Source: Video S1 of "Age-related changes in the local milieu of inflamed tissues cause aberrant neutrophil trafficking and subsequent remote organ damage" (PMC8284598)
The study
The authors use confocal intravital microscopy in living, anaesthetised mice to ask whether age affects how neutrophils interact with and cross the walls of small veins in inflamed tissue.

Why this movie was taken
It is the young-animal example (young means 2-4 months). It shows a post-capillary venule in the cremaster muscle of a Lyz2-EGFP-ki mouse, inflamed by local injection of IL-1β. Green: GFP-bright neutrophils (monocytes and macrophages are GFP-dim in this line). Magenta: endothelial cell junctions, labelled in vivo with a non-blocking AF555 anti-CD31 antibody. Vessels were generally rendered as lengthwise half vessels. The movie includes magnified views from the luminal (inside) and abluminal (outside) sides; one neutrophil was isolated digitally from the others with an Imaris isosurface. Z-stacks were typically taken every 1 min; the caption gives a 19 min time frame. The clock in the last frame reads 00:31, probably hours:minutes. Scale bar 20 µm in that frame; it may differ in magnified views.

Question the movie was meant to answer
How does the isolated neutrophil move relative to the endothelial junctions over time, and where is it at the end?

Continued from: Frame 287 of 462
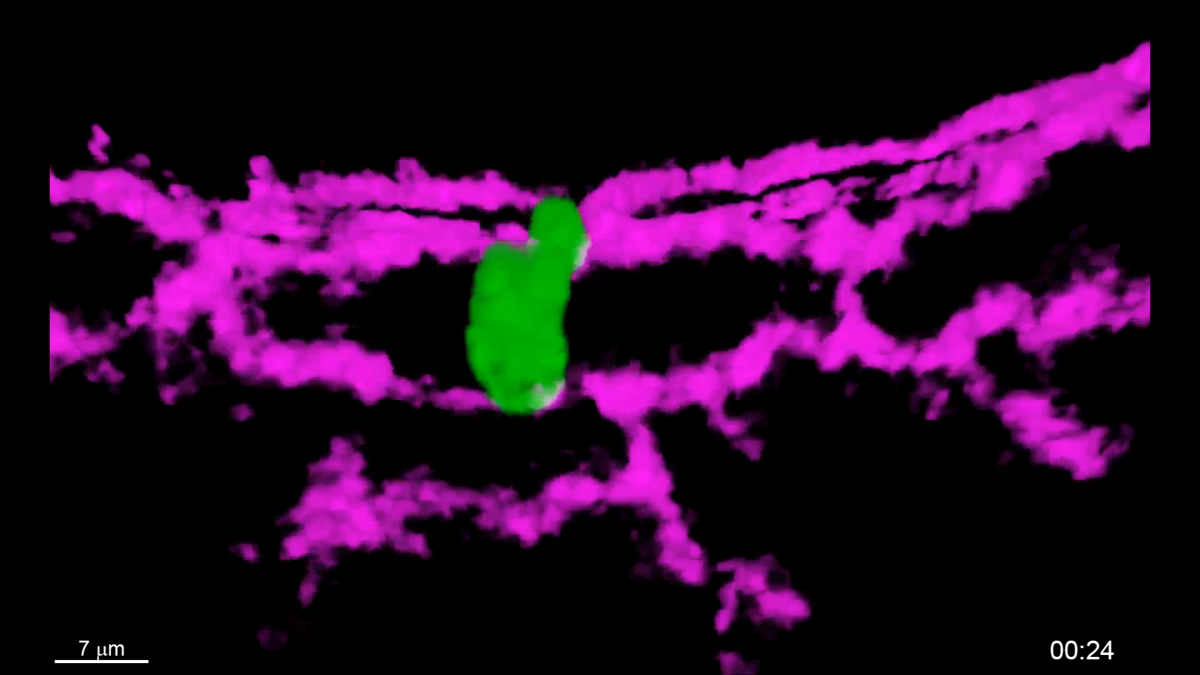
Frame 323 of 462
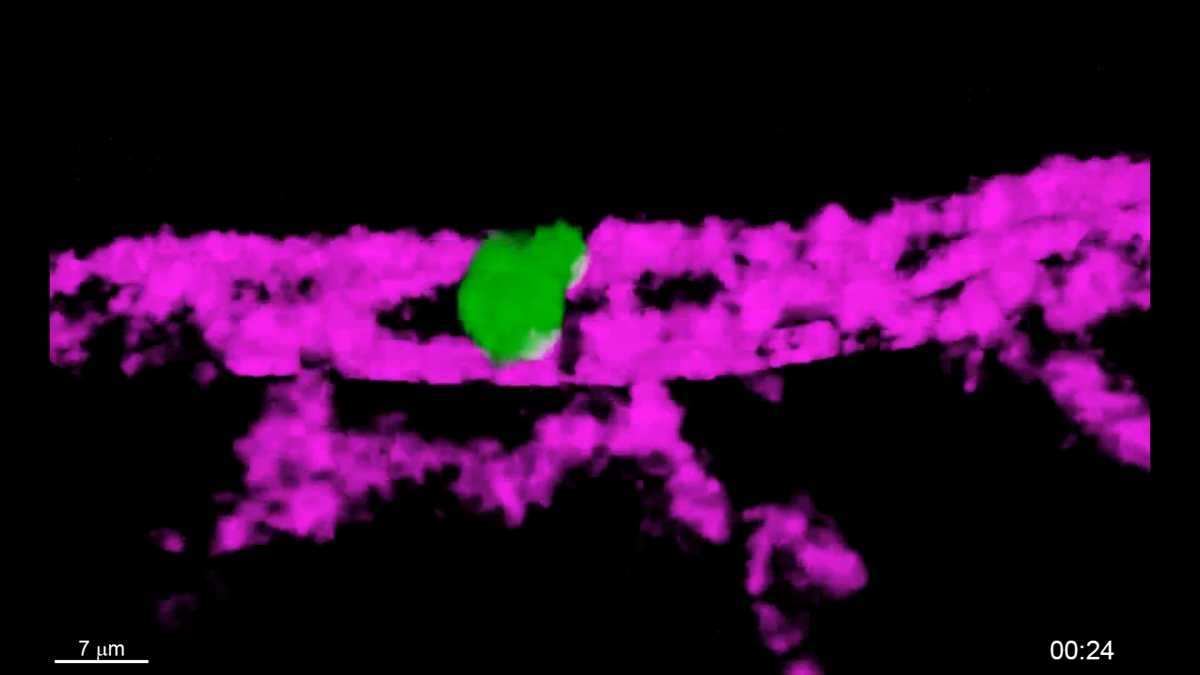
The neutrophil still trails its tail at the exit corner at 00:24. The viewpoint pauses on what is probably the outer face and then turns back toward edge-on, so the cell's apparent rounding, to about 10 by 9 µm, is foreshortening rather than contraction. The gap in CD31 likewise seems to narrow only because borders at different depths now overlap, so it does not show the junction resealing.

The pause does support the earlier reading of depth. Front, neck and slim rear all stay in front of the CD31 borders, as a mostly abluminal cell should. CD31 overlaps only the flanks of the neck, where the border runs in behind the cell on each side, and its outer face stays clear. That again fits a cell lying beneath the border rather than ringed by it. The pale patch at the front's tip stays with the cell as the angle changes, so the front is probably pressed against the next junction from below. A little CD31 shows just past the end of the rear, near where the hidden tail should enter the corner. The tail's release remains untested.

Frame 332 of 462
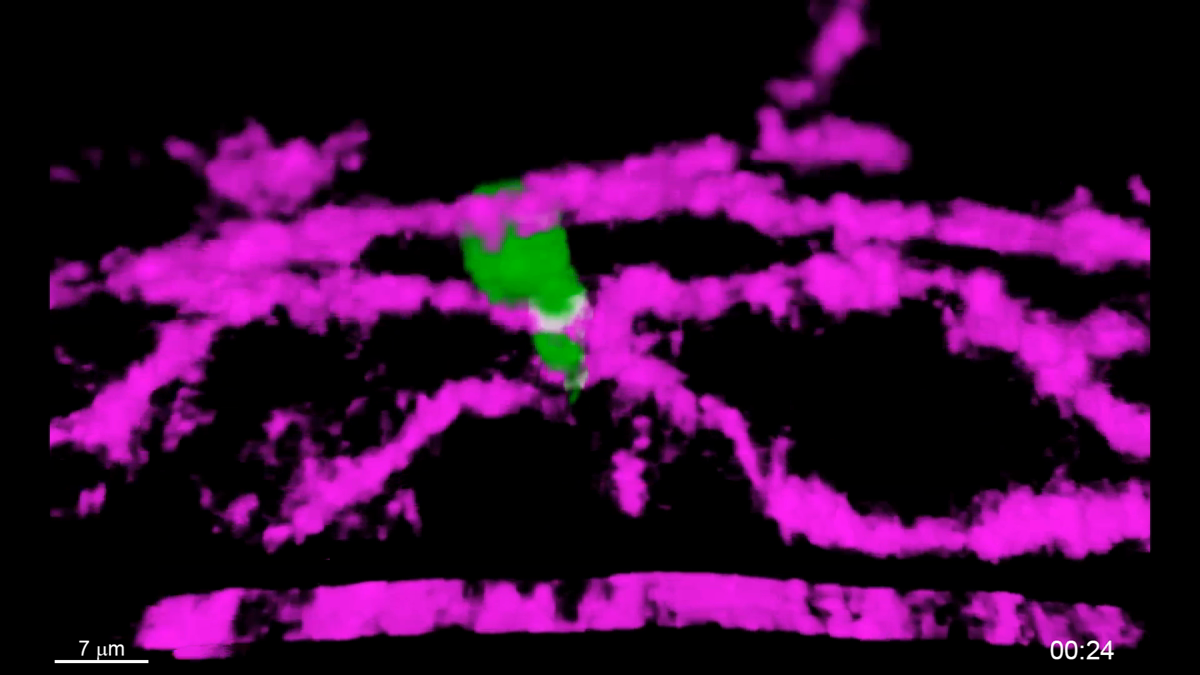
The neutrophil is still tethered at its exit corner at 00:24, and the view back toward the luminal side brings its tail into sight again. As the wall passes through edge-on, the large front stands outside the CD31 band as a dome. The slim rear, roughly 5 µm long with a pointed tail, then shows below it inside one endothelial outline. Once the angle opens further, the two prove to be one continuous cell, so the tail had been hidden from outside rather than withdrawn.

Overlapping CD31 signal again spans the neck, about 4 µm across, now that it is seen from the lumen. A band across the luminal face, with none across the outer face, fits a border lying over a cell that has slid beneath it. The rear's own depth is harder to read here, because CD31 does not label the endothelial cell body around it. A second CD31 border also lies over the far part of the front, though on this curved wall it may belong to another depth.

Most of the cell is therefore outside, and probably only the tail still occupies the corner. The crossing is advanced, not complete, and the tail's release remains to be shown.

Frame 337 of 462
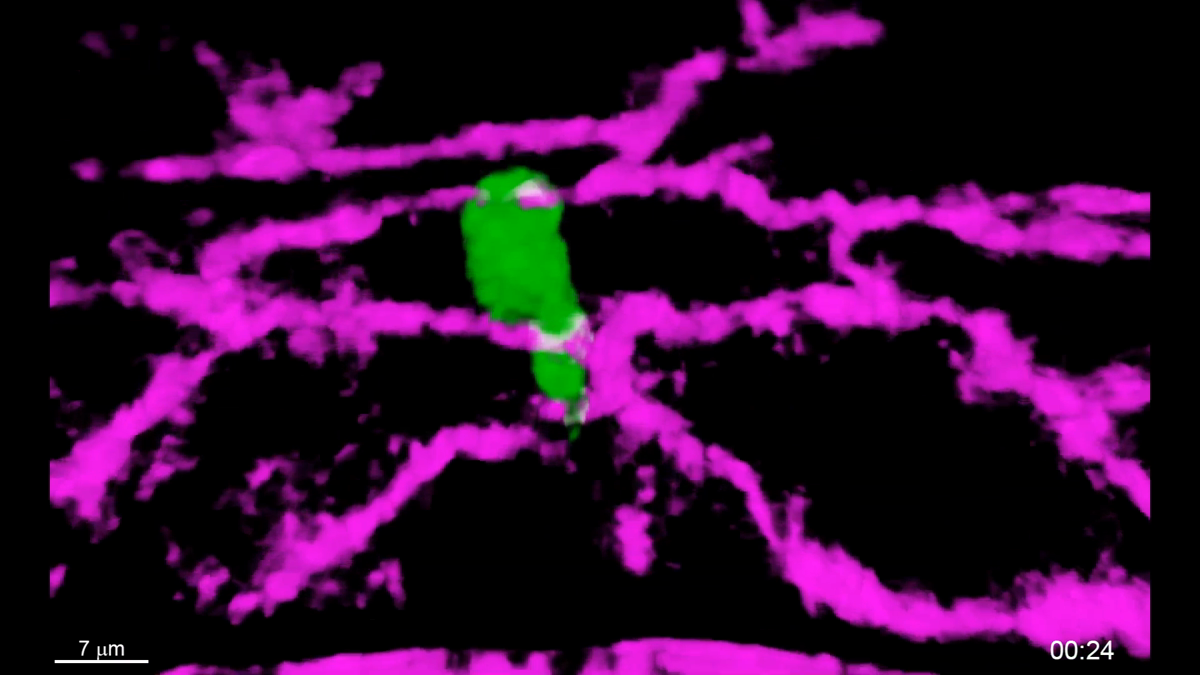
The neutrophil is unchanged at 00:24, with its tail still at the exit corner. Only the viewpoint turns, so its apparent lengthening from about 16 to 20 µm is lost foreshortening, not a forward push.

The better view of the luminal side shows that most of the CD31 covering the far part of the front belonged to a border at another depth, which now slides clear. What stays with the cell is a small pale patch at the tip, where a second, nearer border meets it. The front therefore seems to span the outline of one endothelial cell, from the border over its neck to that cell's next junction. It probably lies beneath that cell, whose body is invisible here because CD31 marks mainly its edges.

CD31 signal still bands the luminal face of the neck, and a fainter patch marks the tail beside the corner, where one border still ends short of the others. The tail thus probably holds the last of the opening, and its release is still untested.

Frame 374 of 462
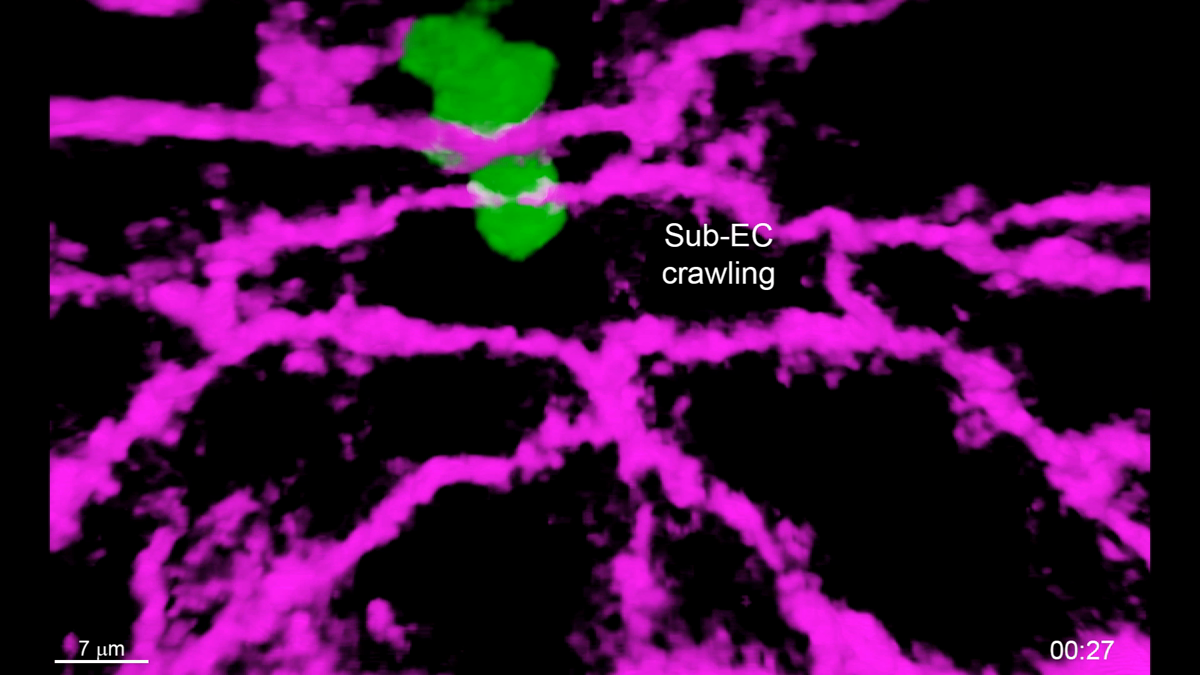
The neutrophil has released its tail and cleared the exit corner, and now crawls away beneath the endothelium. After the hold at 00:24, its slim rear is gone from the corner in the next view, shown at 00:25–00:26, and a broad, blunt end lies just beyond the border that had crossed its neck. The CD31 borders at the corner meet again, so the opening probably closed within about two minutes of the last view of the tail there. Counted from the first pinching at 00:16, the crossing took about nine to ten minutes.

By 00:27 the rear has moved some 4 µm further, while the front has advanced beyond two more CD31 borders. Those borders stay largely intact and lie across the cell, which fits passage underneath them rather than a second crossing, and supports my placing the front beneath the neighbouring endothelial cell. The authors label this "Sub-EC crawling".

In other venules, neutrophils at this stage crawl along pericytes, using ICAM-1 and pericyte CXCL1 (PMC6303217), before breaching that outer layer; it is unlabelled here, so its role is a guess.

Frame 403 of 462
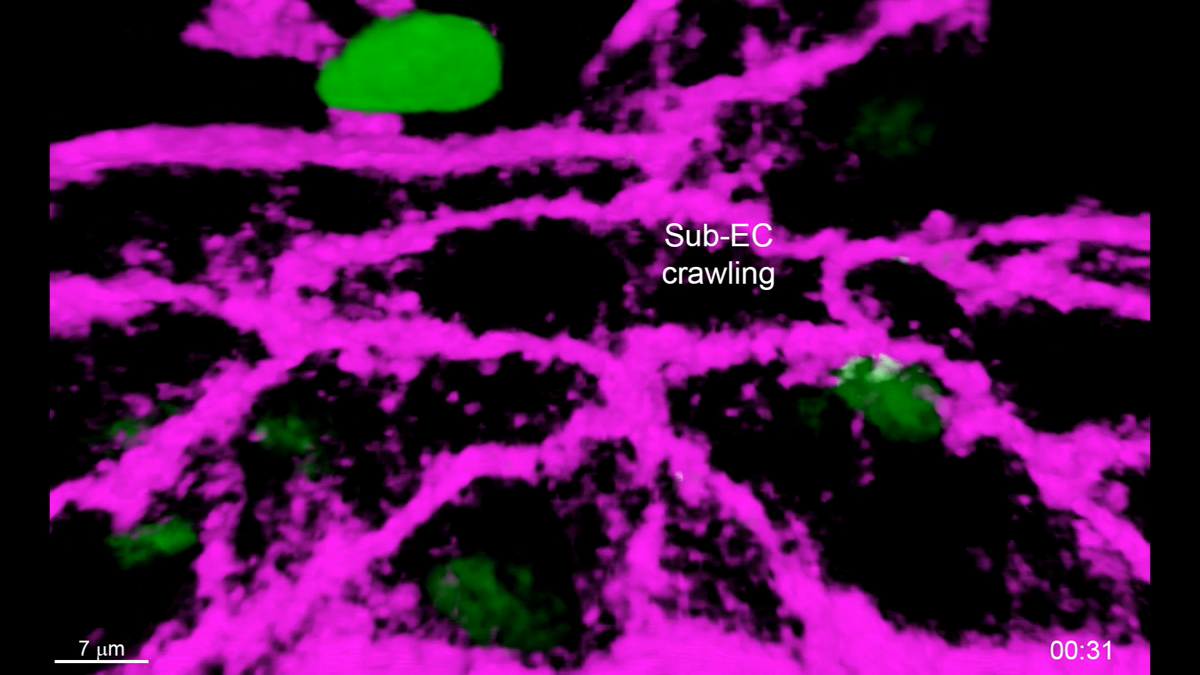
The neutrophil pulls its rear past the last two CD31 borders, then turns along the vessel and slows, so it is no longer straddling any junction nearby. Between 00:27 and 00:28 its trailing end moves about 8 µm across them. The cell stretches to about 27 µm along the vessel, with CD31 overlapping its thin waist. By about 00:29 its bulk has flowed into the thinner end, leaving a short process at the opposite end as the probable new rear. By 00:31 that too is drawn in and the cell is a smooth oval of about 14 by 7 µm, its centre only some 4 µm further along. These lengths follow the displayed scale bar and are upper estimates if the rim lies nearer the viewer. This is a short change of direction, so the thin end was probably a leading protrusion rather than an abandoned one.

The borders it passed are continuous and the exit corner stays closed, which fits passage beneath them, without a lasting gap. At 00:31, though, the cell covers nearby CD31 rather than lying under it, so whether it remains sub-endothelial cannot be read from this angle. The faint neutrophils elsewhere are probably cells the masking had hidden, not new arrivals.

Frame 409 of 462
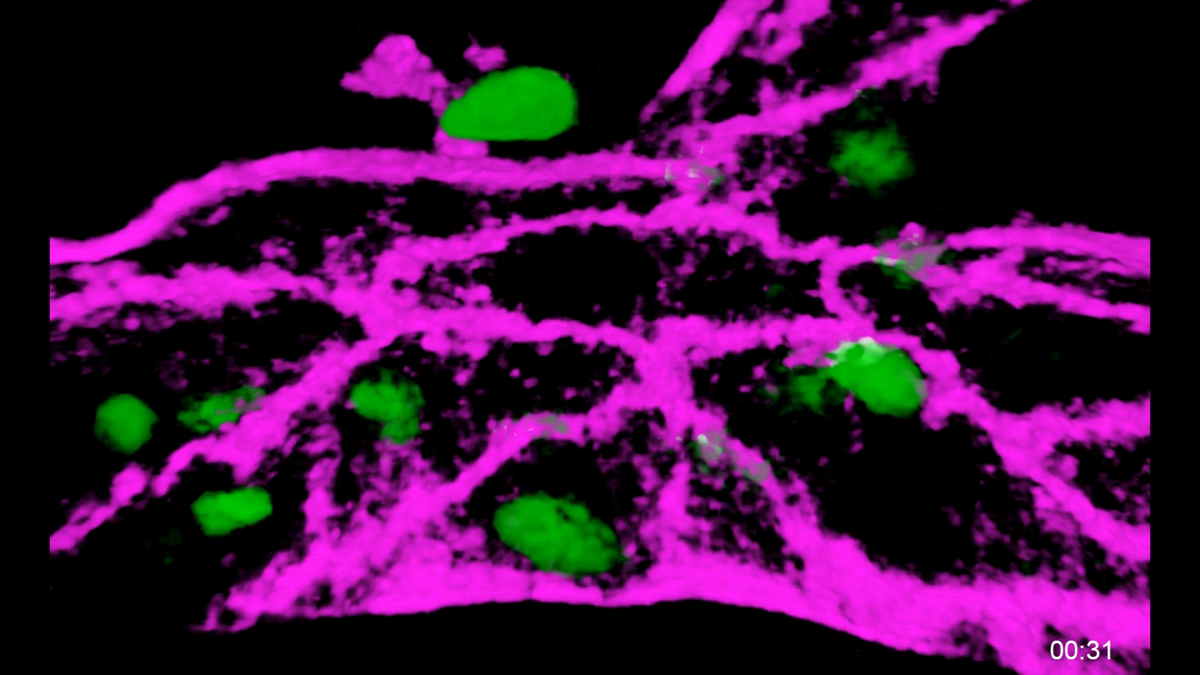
The tracked neutrophil has not moved: the clock stays at 00:31 while the view pulls back, so its smaller outline does not mean it has contracted. The wider view places its end point beside a continuous CD31 border at the rim of the half vessel, with the cell still covering a short CD31 branch. That cell is clear of its exit corner, but the view does not show whether it is still beneath the endothelium or farther out.

The other neutrophils brighten in place, which supports my view that masking had hidden them. Several appear within endothelial outlines, and pale patches mark others overlapping CD31 borders, so the venule is probably still handling many neutrophils at different stages. With no further time points, neither their direction of travel nor whether they are crossing can be judged. The junctional network between them remains largely continuous, with no sign of widespread disruption.

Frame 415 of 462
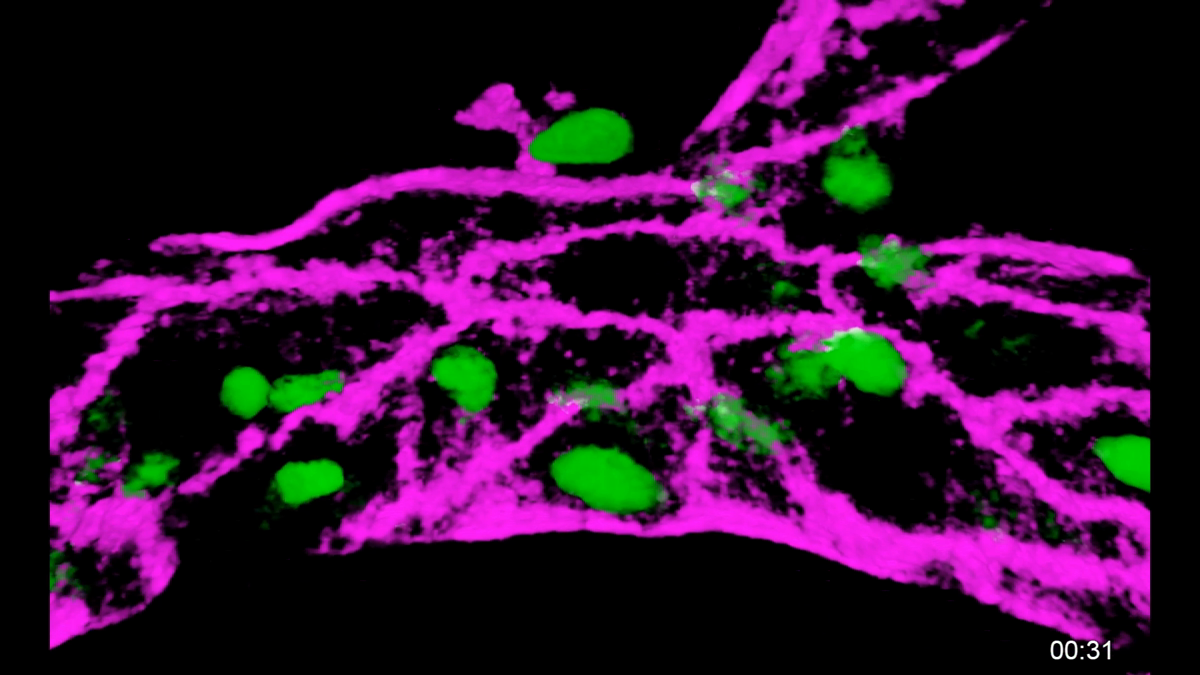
The tracked neutrophil and the vessel wall have not changed, because the clock stays at 00:31 while the view continues to widen and the hidden neutrophils fade back in. The cell keeps its smooth oval shape and its contact with the short CD31 branch. It projects beyond the rim's continuous CD31 border, but this is a half vessel and CD31 fragments lie out there too, so that position alone does not prove it has left the wall.

The faint patches on CD31 borders now resolve into neutrophil bodies. At least four straddle or touch a border, including one near the side branch and two flanking a mid-venule corner. These could be crossing, or crawling over or under the junction. Others sit within endothelial outlines, probably adherent or sub-endothelial. The CD31 lines continue past most of them, so the wall appears to be handling many neutrophils with only local disturbance, although a single time point cannot show which will cross.

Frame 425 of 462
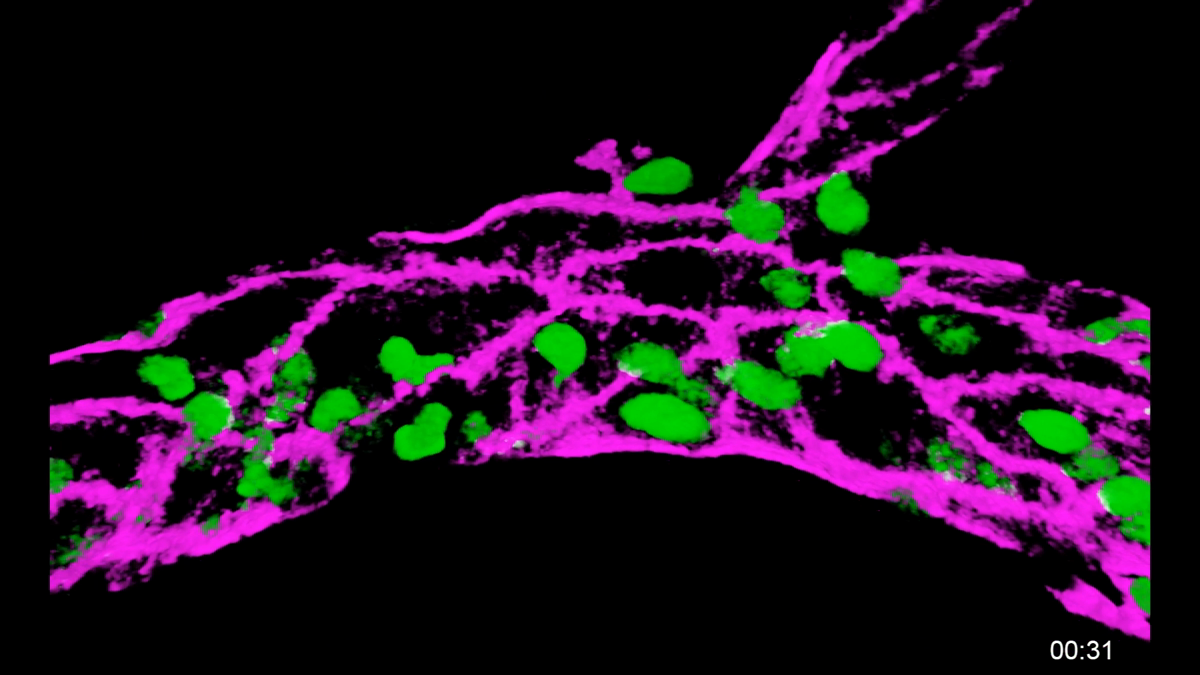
The tracked neutrophil and the endothelium are unchanged, since the clock stays at 00:31. The rest of the neutrophil population comes more fully into view as hidden cells fade back in and the view widens, so the rising count is not new recruitment.

The wider view shows that neutrophils are unevenly spread along the wall. Several gather where CD31 borders converge near one end of the visible venule. One rounded body there has overlapping CD31 signal along its edge, and a patchy string of neutrophil signal runs beside the junction to a lobed body. This could be a shared exit site, as hotspots in other venules are, or simply cells held at the same corner; no passage is seen.

Nearby, two bodies that looked separate now join as a dumbbell beside a border. They may be one cell or two touching, so this shape alone does not show squeezing. CD31 borders remain traceable around most cells, again without widespread disruption.

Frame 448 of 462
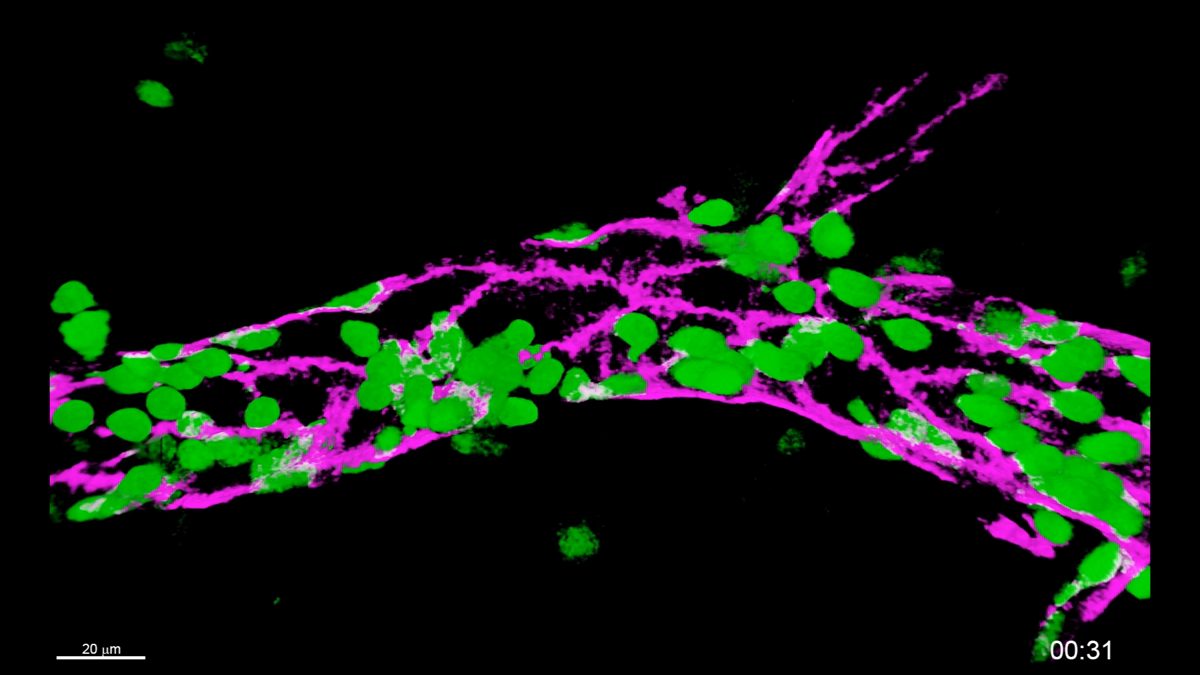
The inflamed venule is handling neutrophils at several stages at once, and the tracked crossing was one of many interactions along its wall. The clock stays at 00:31, so the rising count is the return of masked cells and a wider view, not recruitment.

The cells around the converging CD31 borders now form a dense cluster with extensive overlapping CD31 signal. It lies at the same stretch of wall, beside the same thick border, as the cluster seen at 00:12, so the crowding has lasted or recurred there over 19 minutes. This strengthens the case for a shared exit site, though neutrophils held on either face of the junction would look similar and none there was followed. Other neutrophils lie flattened along the vessel rim, as cells confined beneath endothelium can, and several sit roughly 30–60 µm outside the wall. Those probably left the circulation earlier; the dimmest could be monocytes or macrophages.

The tracked neutrophil remains oval beside its CD31 branch. The wide-view scale bar makes it about 10 by 6 µm, so the 14 by 7 µm read in the close view was probably too large. It has cleared its exit junction, but its final layer remains unresolved.

